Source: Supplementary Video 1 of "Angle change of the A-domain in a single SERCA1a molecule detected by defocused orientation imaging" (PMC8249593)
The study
The authors study the calcium pump SERCA1a (rabbit, expressed in COS-1 cells). Single molecules carry the red fluorophore ReAsH on the actuator (A) domain, sit in a lipid nanodisc and are held on Ni-NTA glass. No cells are in view. The microscope is deliberately defocused (about 640 nm), so the shape of the blurred spot depends on the dye's orientation.

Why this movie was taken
To follow one molecule with its substrates, 1 µM ATP and 100 µM Ca2+, at 5 °C, one frame per second (50 frames; printed clock 00:01 to 00:50). Upper left: the measured defocused image. Upper right: the pattern rendered from the estimated angles; frames where the estimate failed or was wrong were eliminated. Below: estimated zenith angle θ (vertical) against azimuth angle φ (horizontal), ticks every 50°. Each cross is one time point, its colour coding time; all crosses are drawn from the start. The circled cross appears to be the current frame (not stated). Angles are relative. No spatial scale bar.

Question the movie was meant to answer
How does the dye's orientation behave over time when ATP and Ca2+ are present?

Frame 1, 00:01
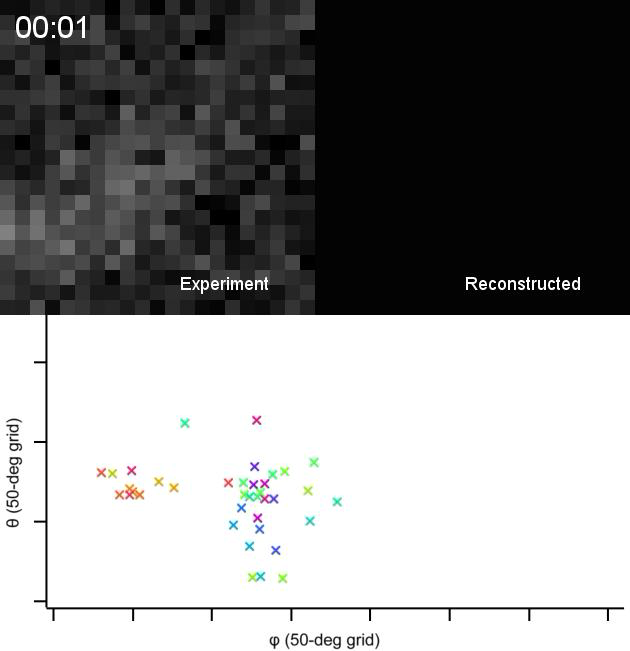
The system is one SERCA1a molecule, the P-type ATPase that returns Ca2+ to the sarcoplasmic reticulum so muscle can relax. Its cytoplasmic N domain binds ATP, its P domain takes the phosphate, and its A domain couples these steps to the transmembrane Ca2+ sites. Structural work shows the A domain tilting and swinging widely as the pump passes between E1 and E2 states; the largest rotation, roughly 90°, accompanies E1P to E2P and helps open the Ca2+ sites to the lumen [PMC8501872]. ReAsH on that domain should report these movements, provided it is held rigidly. Ca2+ should keep the transport sites supplied, while scarce ATP and 5 °C should slow turnover, probably enough for some states to last seconds. A nanodisc has no lumen, so the pump can cycle without building a gradient.

At this moment the A domain's orientation is unresolved: the dye gives only a faint, diffuse pattern, with no reconstruction and no circled cross. Much of the apparent elongation comes from a second patch of light at the edge of the field, probably a neighbouring fluorophore, so it should not be read as dye orientation. The pump's conformational state cannot be assigned. The pre-drawn record already groups orientations into two azimuth ranges about 80° apart, with wide θ scatter in the larger group. This suggests at least two preferred A-domain orientations, though dye wobble and fitting error could contribute; their order and dwell times remain to be seen.

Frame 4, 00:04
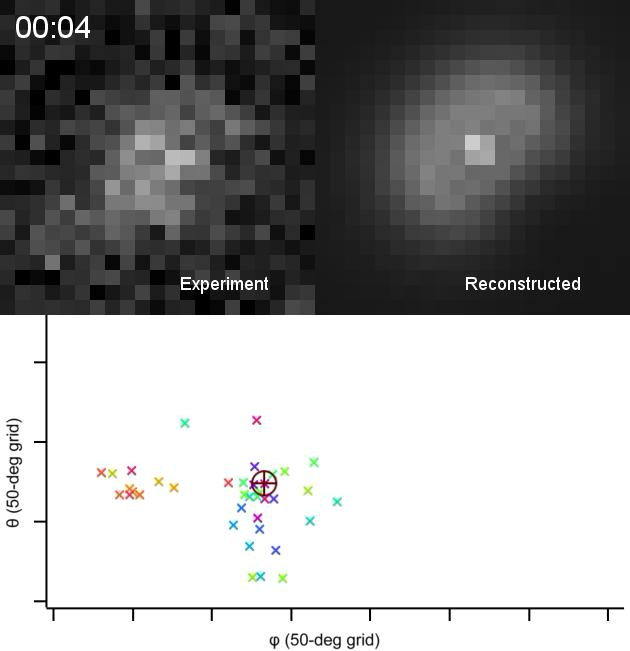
The A domain appears to be staying near one preferred orientation. The first two accepted estimates, at 00:02 and 00:04, both fall in the larger azimuth group, with almost the same φ and θ only about 10° apart. That difference is small beside the group's scatter, so dye wobble or fitting error could explain it, and it need not be a domain movement. The estimate at 00:03 was rejected, so a brief excursion and return cannot be excluded.

A pause of this length is plausible. At 1 µM ATP and 5 °C, a Ca2+-loaded E1 pump could wait around a second or longer for nucleotide, and a phosphorylated pump could wait as long for a slow E1P to E2P step. Orientation alone cannot tell these apart. The dye's brighter pattern at 00:04 resolves its orientation better, but the brightening itself probably reflects dye emission and not a step in pumping.

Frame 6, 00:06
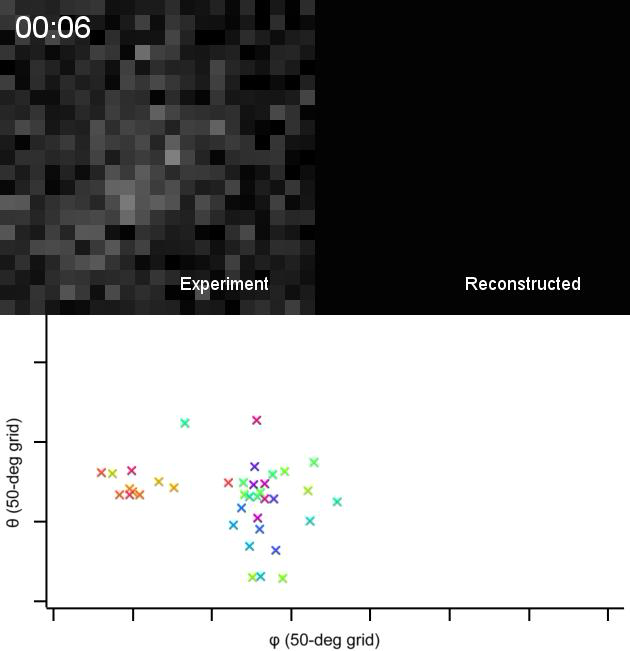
The A domain appears to keep its azimuth while its apparent tilt shifts, so this interval gives no sign of a swing to the other preferred orientation. At 00:05 the dye's φ is within about 5° of its 00:04 value, but θ has moved by roughly 20°, and the reconstructed pattern has become more lopsided. In crystal structures, the A domain tilts by about 30° when ATP closes the headpiece on Ca2+-loaded E1, well before the larger E1P to E2P rotation. A small tilt like that is possible here, but one step cannot establish it. The dye was dim at 00:05, and stray light from a neighbouring emitter still reaches the edge of its pattern; either could bias θ, as could dye wobble.

At 00:06 the orientation is lost again. A faint pattern remains, so the dye may be emitting few photons or reorienting within the one-second exposure; a brief excursion of the pump would go unseen.

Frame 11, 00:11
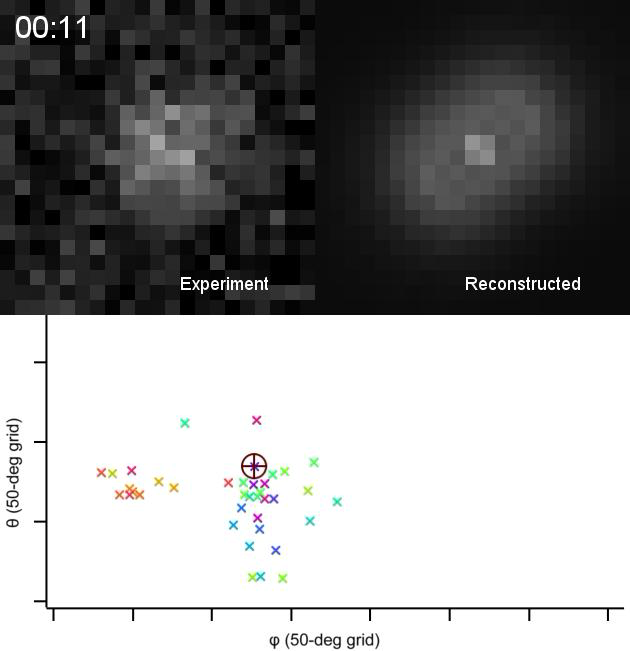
The A domain still shows no swing to the other preferred orientation, and the small tilt considered at 00:05 did not last. At 00:08 θ is back near its 00:04 value, and at 00:11 it lies about 10° farther the other way. φ stays essentially the same between these two estimates and within several degrees of the earlier ones. Tilt changes in both directions around a steady azimuth look more like domain rocking, dye wobble or fitting error than an ordered step in the cycle. The neighbouring emitter that overlapped the edge of the pattern goes out between 00:07 and 00:08, probably by bleaching, so estimates from here on are free of its light.

A dwell approaching 10 s is probably still compatible with slow steps at 5 °C and scarce ATP. ATP could also bind and leave without producing a large A-domain rotation.

The orientation was undetermined at 00:07, 00:09 and 00:10. Because the dye was brighter at 00:09 and 00:10 than in the accepted 00:08 frame, dimness alone does not explain every rejection. Reorientation within an exposure or a poor fit is possible. The bright 00:10 pattern still resembles the first orientation more than a turned one, which makes a swing then less likely.

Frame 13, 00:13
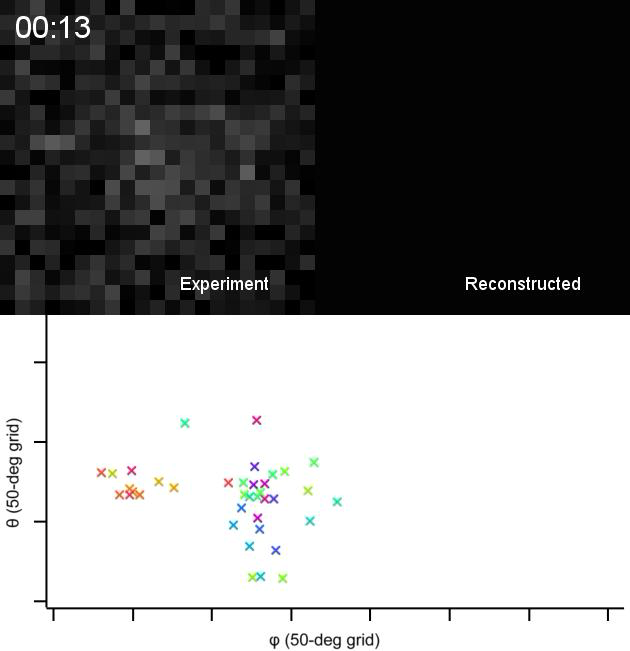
The A domain still appears to occupy its first preferred orientation, now for about 10 s apart from the unresolved gaps. At 00:12 the dye's estimated θ swings back by about 20°, returning to its 00:02 value, while φ moves only about 12°, far short of the roughly 80° separating the two groups. Returning to an earlier orientation fits wobble around one conformation better than progress through the cycle. The 00:12 estimate also rests on less than half the light collected at 00:11, so fitting error could account for much of the shift.

At 00:13 ReAsH is about as dim as at 00:12, but its light is spread too irregularly to yield an orientation. Partial blinking could lower the emission, and motion within the exposure could blur the pattern; a tilt toward the optical axis could also weaken excitation, but this frame cannot show one. The dye has not bleached, since it still emits above background and the pre-drawn record contains many estimates not yet reached, including the whole second azimuth group. The pump's state remains unassigned.

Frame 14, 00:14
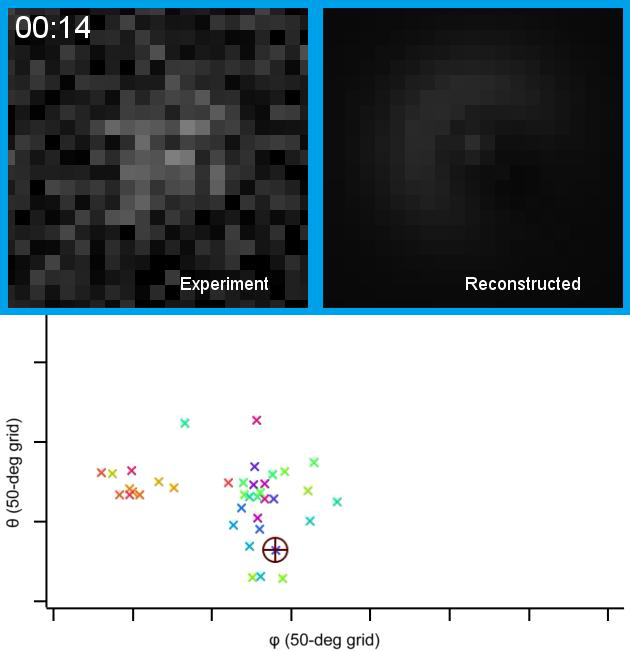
The A domain may have tilted without swinging: at 00:14 the dye's φ is within a few degrees of its 00:12 value, while θ has fallen by about 30° to its lowest value so far. A border now surrounds the images, so the authors seem to mark the start of a phase here, though its meaning is not stated. The shift exceeds any earlier frame-to-frame change and resembles in size the A-domain tilt known from crystal structures when ATP closes the Ca2+-loaded headpiece.

That assignment is only a guess. The absolute direction of tilt is unknown, and the measured pattern resembles the untilted patterns of the previous seconds more than the one-sided reconstructed crescent, so fitting error is a serious alternative. In solution and in simulations the Ca2+-bound headpiece can also close without ATP [PMC3203174], so even a real tilt need not report nucleotide binding. Whether it lasts can be tested over the coming seconds.

ReAsH has partly recovered from the dim 00:13 frame. There is still no sign of the roughly 80° change in azimuth, so the pump's state remains unassigned.

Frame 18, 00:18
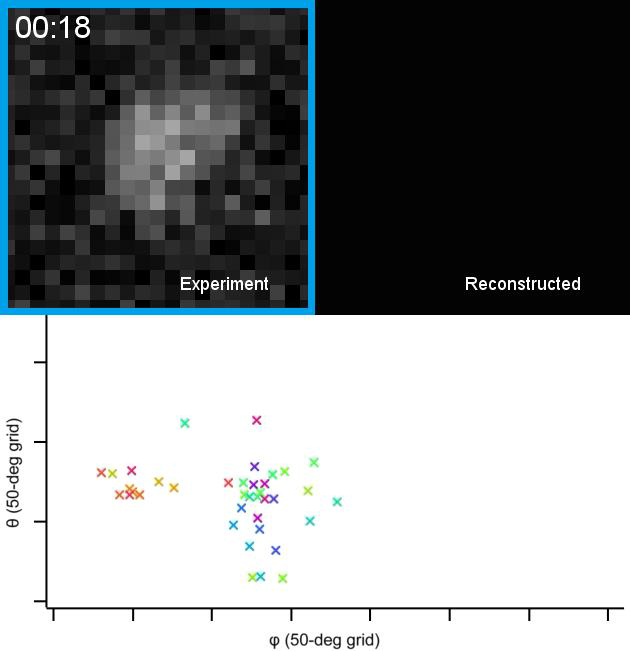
The A domain did not hold the low-θ tilt suggested at 00:14. Over the next two seconds θ rises by about 13° per frame, recovering most of the 30° drop by 00:16, while φ drifts about 20° toward the second azimuth group. That covers only a quarter of the separation, and φ remains within the first group's spread, so no swing is resolved. The gradual return weakens my guess that ATP-driven headpiece closure had produced a stable tilt, although the authors' border persists through 00:18, so they treat these seconds as one phase. Slow rocking of the domain around one conformation is possible, but all three fits rest on few photons, so dye wobble or fitting error could also give this drift.

The orientation is then lost at 00:17 and 00:18. ReAsH emits at 00:18 as strongly as at any time so far, so photon shortage is an unlikely reason for that rejection; motion during the exposure or an ambiguous fit is more plausible. This bright pattern is very like the earlier bright ones in the first orientation and less like a turned one, which argues against an azimuthal swing in the gap.

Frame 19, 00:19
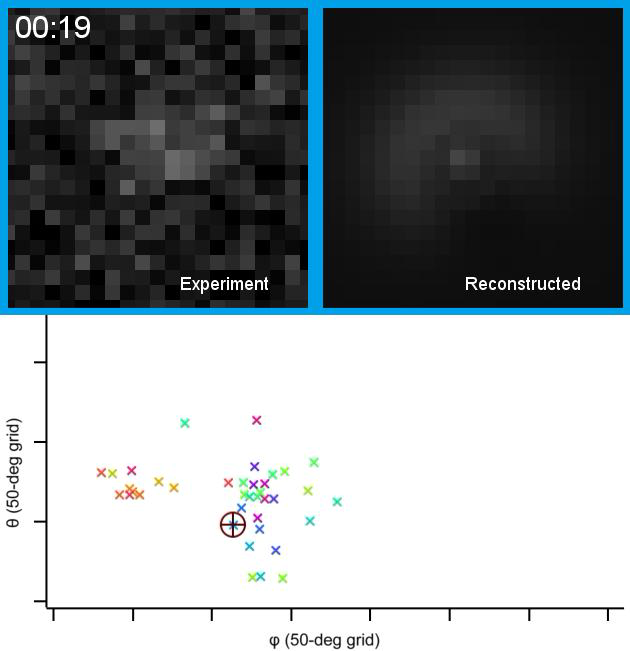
The A domain remains in its first orientation range: after the two unresolved seconds, the estimate at 00:19 lies about 10° lower in θ and 5° farther toward the second azimuth group than at 00:16. This puts φ near that edge of the first range, but still roughly 60° from the centre of the other, so no swing is established. Because θ has reversed its rise, the 00:14 to 00:16 drift looks even less like steady progress through the cycle; rocking, dye wobble or fitting error suffices.

ReAsH has dimmed sharply since 00:18, and the noisy pattern matches the reconstructed crescent only partly, so a 10° change carries little weight. The pump may be waiting for scarce ATP or at a slow later step, or be temporarily inactive. Similar orientations on both sides of the gap argue against a lasting swing, but not a brief one.

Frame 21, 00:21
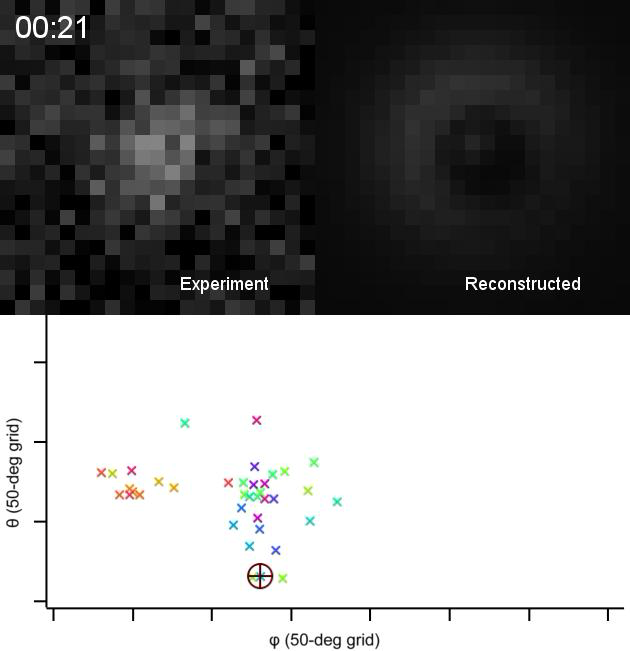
The A domain may be tilting within its first orientation range. From 00:19 to 00:21, three consecutive accepted estimates lower θ by about 14° and then 19°, to the lowest value so far, while φ moves about 17° away from the second group. This approximately retraces the 00:14 to 00:16 drift in reverse, which fits reversible rocking better than one-way progress through the cycle, although coupled errors in θ and φ could draw the same line. The total, about 33°, is again close to the tilt linked to headpiece closure by ATP, but the similarity in size does not identify that step. The authors' border ends after 00:20, so they seem to close their marked phase just as the estimate becomes extreme.

The tilt is doubtful at both frames. The 00:21 reconstruction is a near-ring with a dark centre, as expected when the dye lies near the optical axis, yet the measured spot has a filled centre and no obvious dimming. At 00:20, too, the measured pattern resembles the untilted first orientation more than its own crescent. Near the optical axis azimuth is also poorly defined. These low-θ estimates may therefore be fitting errors. No swing toward the second group is seen.

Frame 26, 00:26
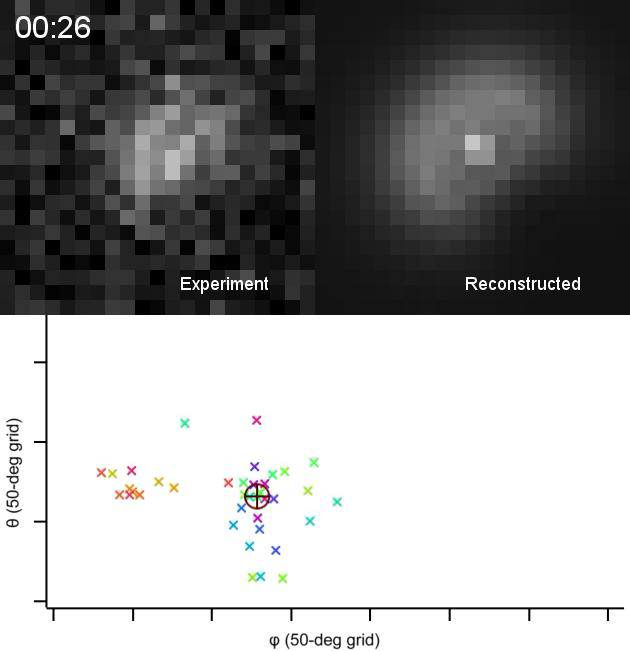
The A domain returns to its first orientation after one possible large excursion. At 00:21 to 00:22 θ climbs back about 35°, so the low tilt did not last. At 00:23 and 00:26, when ReAsH is brightest, the estimates agree within about 5° in φ and hardly differ in θ. Between them, φ moves about 55° away from the second group at 00:24, then about 95° toward it at 00:25, while θ rises nearly 50°.

That jump is close in size to the E1P to E2P rotation, but it starts from an outlying estimate. At 00:25 the dye lies only about 45° in φ from the 00:26 position, and some 40° higher in θ than the second group, so it does not match that orientation. Both outliers come from dim, noisy patterns, making fitting error likely; a brief excursion or flexible-domain wobble remains possible. The paired bright estimates are the stronger evidence: they suggest a preferred conformation that the domain keeps or revisits, with no completed cycle established.

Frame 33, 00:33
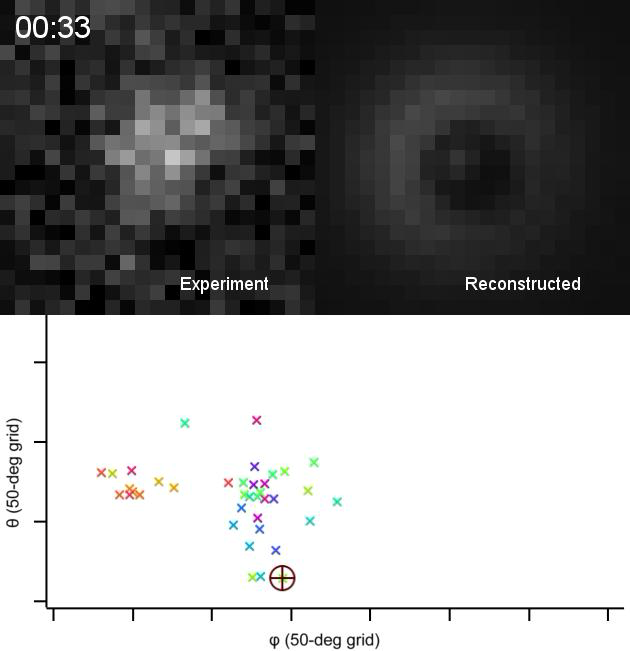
The A domain seems to keep revisiting its first orientation while the dye signal wavers around it. The brighter estimates at 00:28 and 00:31 agree closely in φ, lie within about 8° of each other in θ, and fall near the 00:26 value. The dimmer estimates at 00:27, 00:29 and 00:32 shift toward higher θ and away from the second group, by as much as 45° in φ between neighbouring estimates. The equally dim estimate at 00:30 does not: it falls back at the first orientation's centre. Dim frames are therefore not consistently displaced, and wider fitting error is enough to explain the excursions, though a brief tilt that also weakens excitation is possible.

At 00:33 θ falls by nearly 70° with φ almost unchanged. I doubt the domain tilted that far: the measured pattern is bright and filled, matching the usual first-orientation pattern well, while the reconstruction is a faint ring. As at 00:21, a misfit is likelier.

No accepted estimate shown so far enters the second group, so the pump may be waiting at a slow step or be inactive.

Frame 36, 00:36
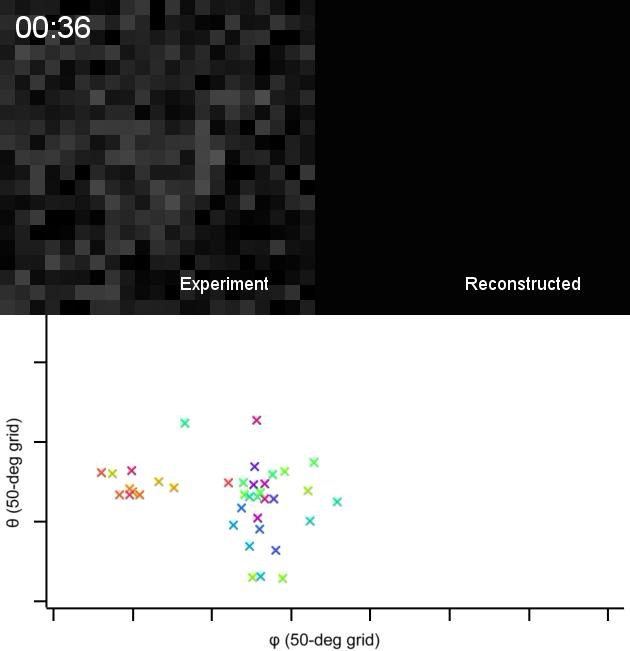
The A domain still shows no resolved swing to the second orientation, and by 00:36 ReAsH is so dim that its orientation is lost. At 00:34 the low θ of 00:33 repeats almost exactly, but I still suspect a misfit: the measured pattern is again bright and filled while the reconstruction is a faint ring. Repetition could mean a tilt lasting two seconds, or just the same error on a similar pattern. The 20° change in φ carries little weight, because azimuth is poorly defined near the optical axis.

At 00:35 θ rises by about 55° and φ moves about 35° away from the second group as the dye dims, the direction earlier dim estimates took.

The near-loss of signal at 00:36 could be blinking or a tilt that weakens excitation. Bleaching is unlikely, since unvisited estimates remain, nearly all in the second group. A lasting reorientation may therefore be near, but this interval does not show it.

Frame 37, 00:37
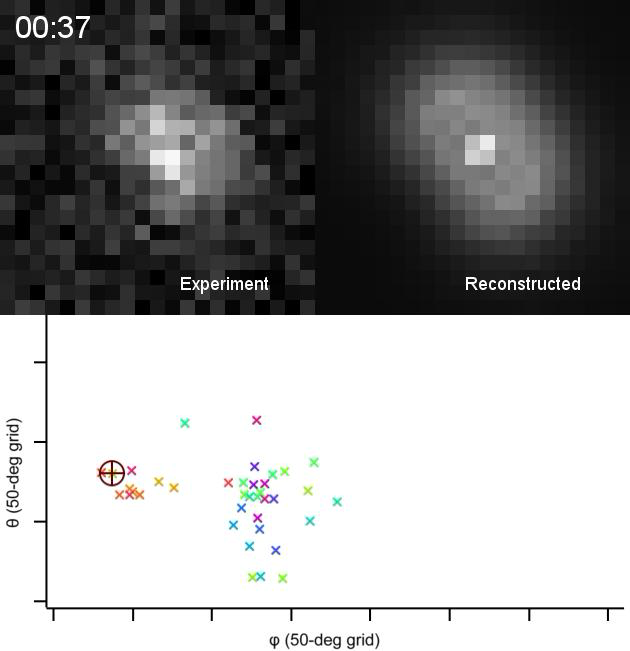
The A domain appears to have swung into its second orientation, the first accepted estimate there after more than 30 s. Across the dim second at 00:36, φ moves about 125° from the 00:35 outlier, or roughly 90° from the first group's centre, while θ rises only about 10°. The measured pattern supports the turn independently of the fit: its long axis has changed diagonal compared with the earlier seconds. ReAsH is also brighter than in any earlier frame, so the near-loss at 00:36 was not bleaching; it may have been a blink or part of the reorientation itself. The brightening could mean that the new orientation is better excited, but blinking could also give it.

A 90° change in azimuth resembles the A-domain rotation known for E1P to E2P, and a long wait followed by a fast swing would suit a slow step at 5 °C. That assignment is still a guess: a dipole has no head or tail, so the direction of rotation is ambiguous (the 125° step from 00:35 is equally a turn of some 60° the other way), and rolling of the whole nanodisc could also change φ. Most unvisited estimates lie near this orientation, so it probably recurs or persists.

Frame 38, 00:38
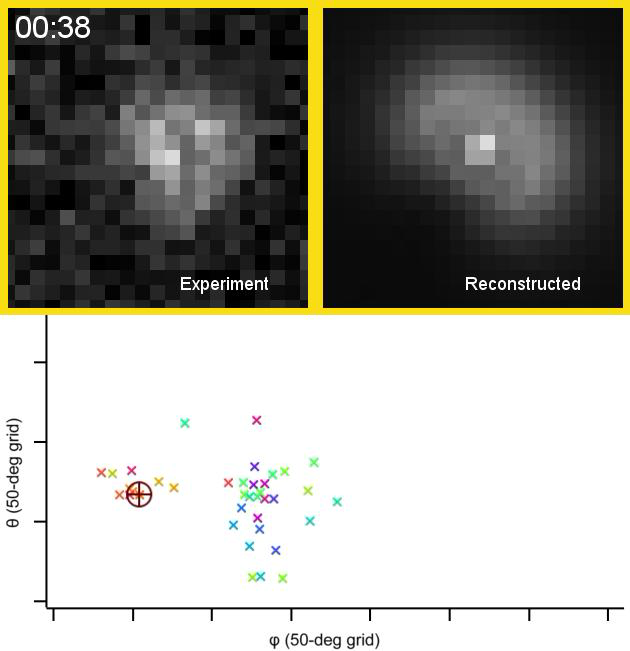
The A domain appears to stay in its second orientation, so the swing at 00:37 was probably not a one-frame misfit. At 00:38 a second consecutive estimate falls in that group, and ReAsH stays as bright as at 00:37. φ moves only about 17° back toward the first group, still roughly 75° from its centre, and θ drops about 14°, which puts the dye among the most closely packed estimates there. The measured pattern broadly keeps its shape, so this looks like settling, wobble or fitting error, not another swing. The reconstruction is more lopsided than the measured pattern.

If the swing was E1P to E2P, the domain may now be docked against the P domain. Crystal structures show the headpiece open in Ca2+-bound E1 without nucleotide, but in solution FRET it is compact with Ca2+ bound [PMC3394785], so the first orientation need not have been a loose one. A rolled nanodisc could also persist like this. A border, different from the one at 00:14 to 00:20, now surrounds the images and presumably marks a second phase chosen by the authors; its meaning is not stated.

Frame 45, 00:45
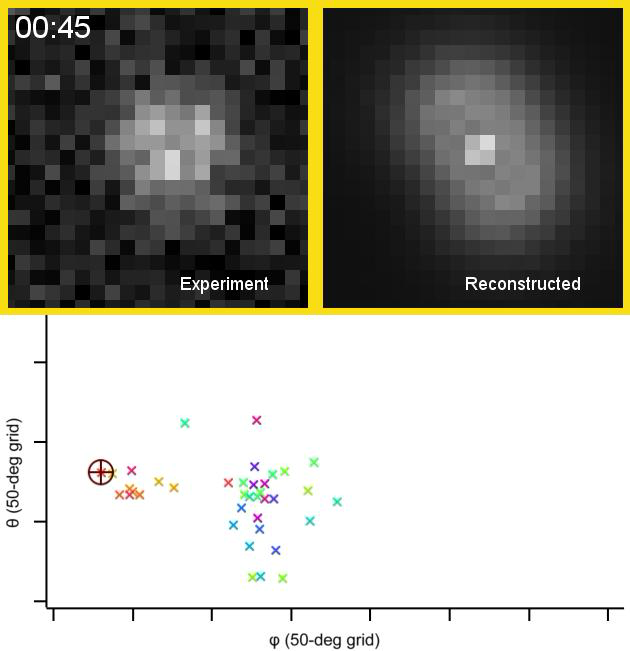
The A domain has now held its second orientation for about eight seconds, so this looks like a lasting state and not a brief excursion. The estimates from 00:39 to 00:45 all stay in that group. φ wanders about 22° toward the first group by 00:40, returns by 00:41, and ends at the far edge at 00:45, close to the 00:37 estimate. The excursion stops more than 50° from the first group's centre, and the 00:45 shift mostly revisits an earlier angle, so wobble or fitting error suffices. ReAsH also stays nearly twice as bright as its average over the first 35 s, with much less flicker, which independently marks a changed state of the dye, its surroundings or its orientation.

θ varies by only about 14°, against roughly 100° in the first orientation, but this does not show a more tightly held domain. The brighter dye gives better fits, and among comparably bright, well-fitted frames of the first orientation θ spread over only about 20°, while φ spread less than it does here. If the swing was E1P to E2P, slow dephosphorylation or the return from E2 to E1 at 5 °C could prolong this dwell. One swing without a return does not show a completed cycle, and a rolled nanodisc remains possible.

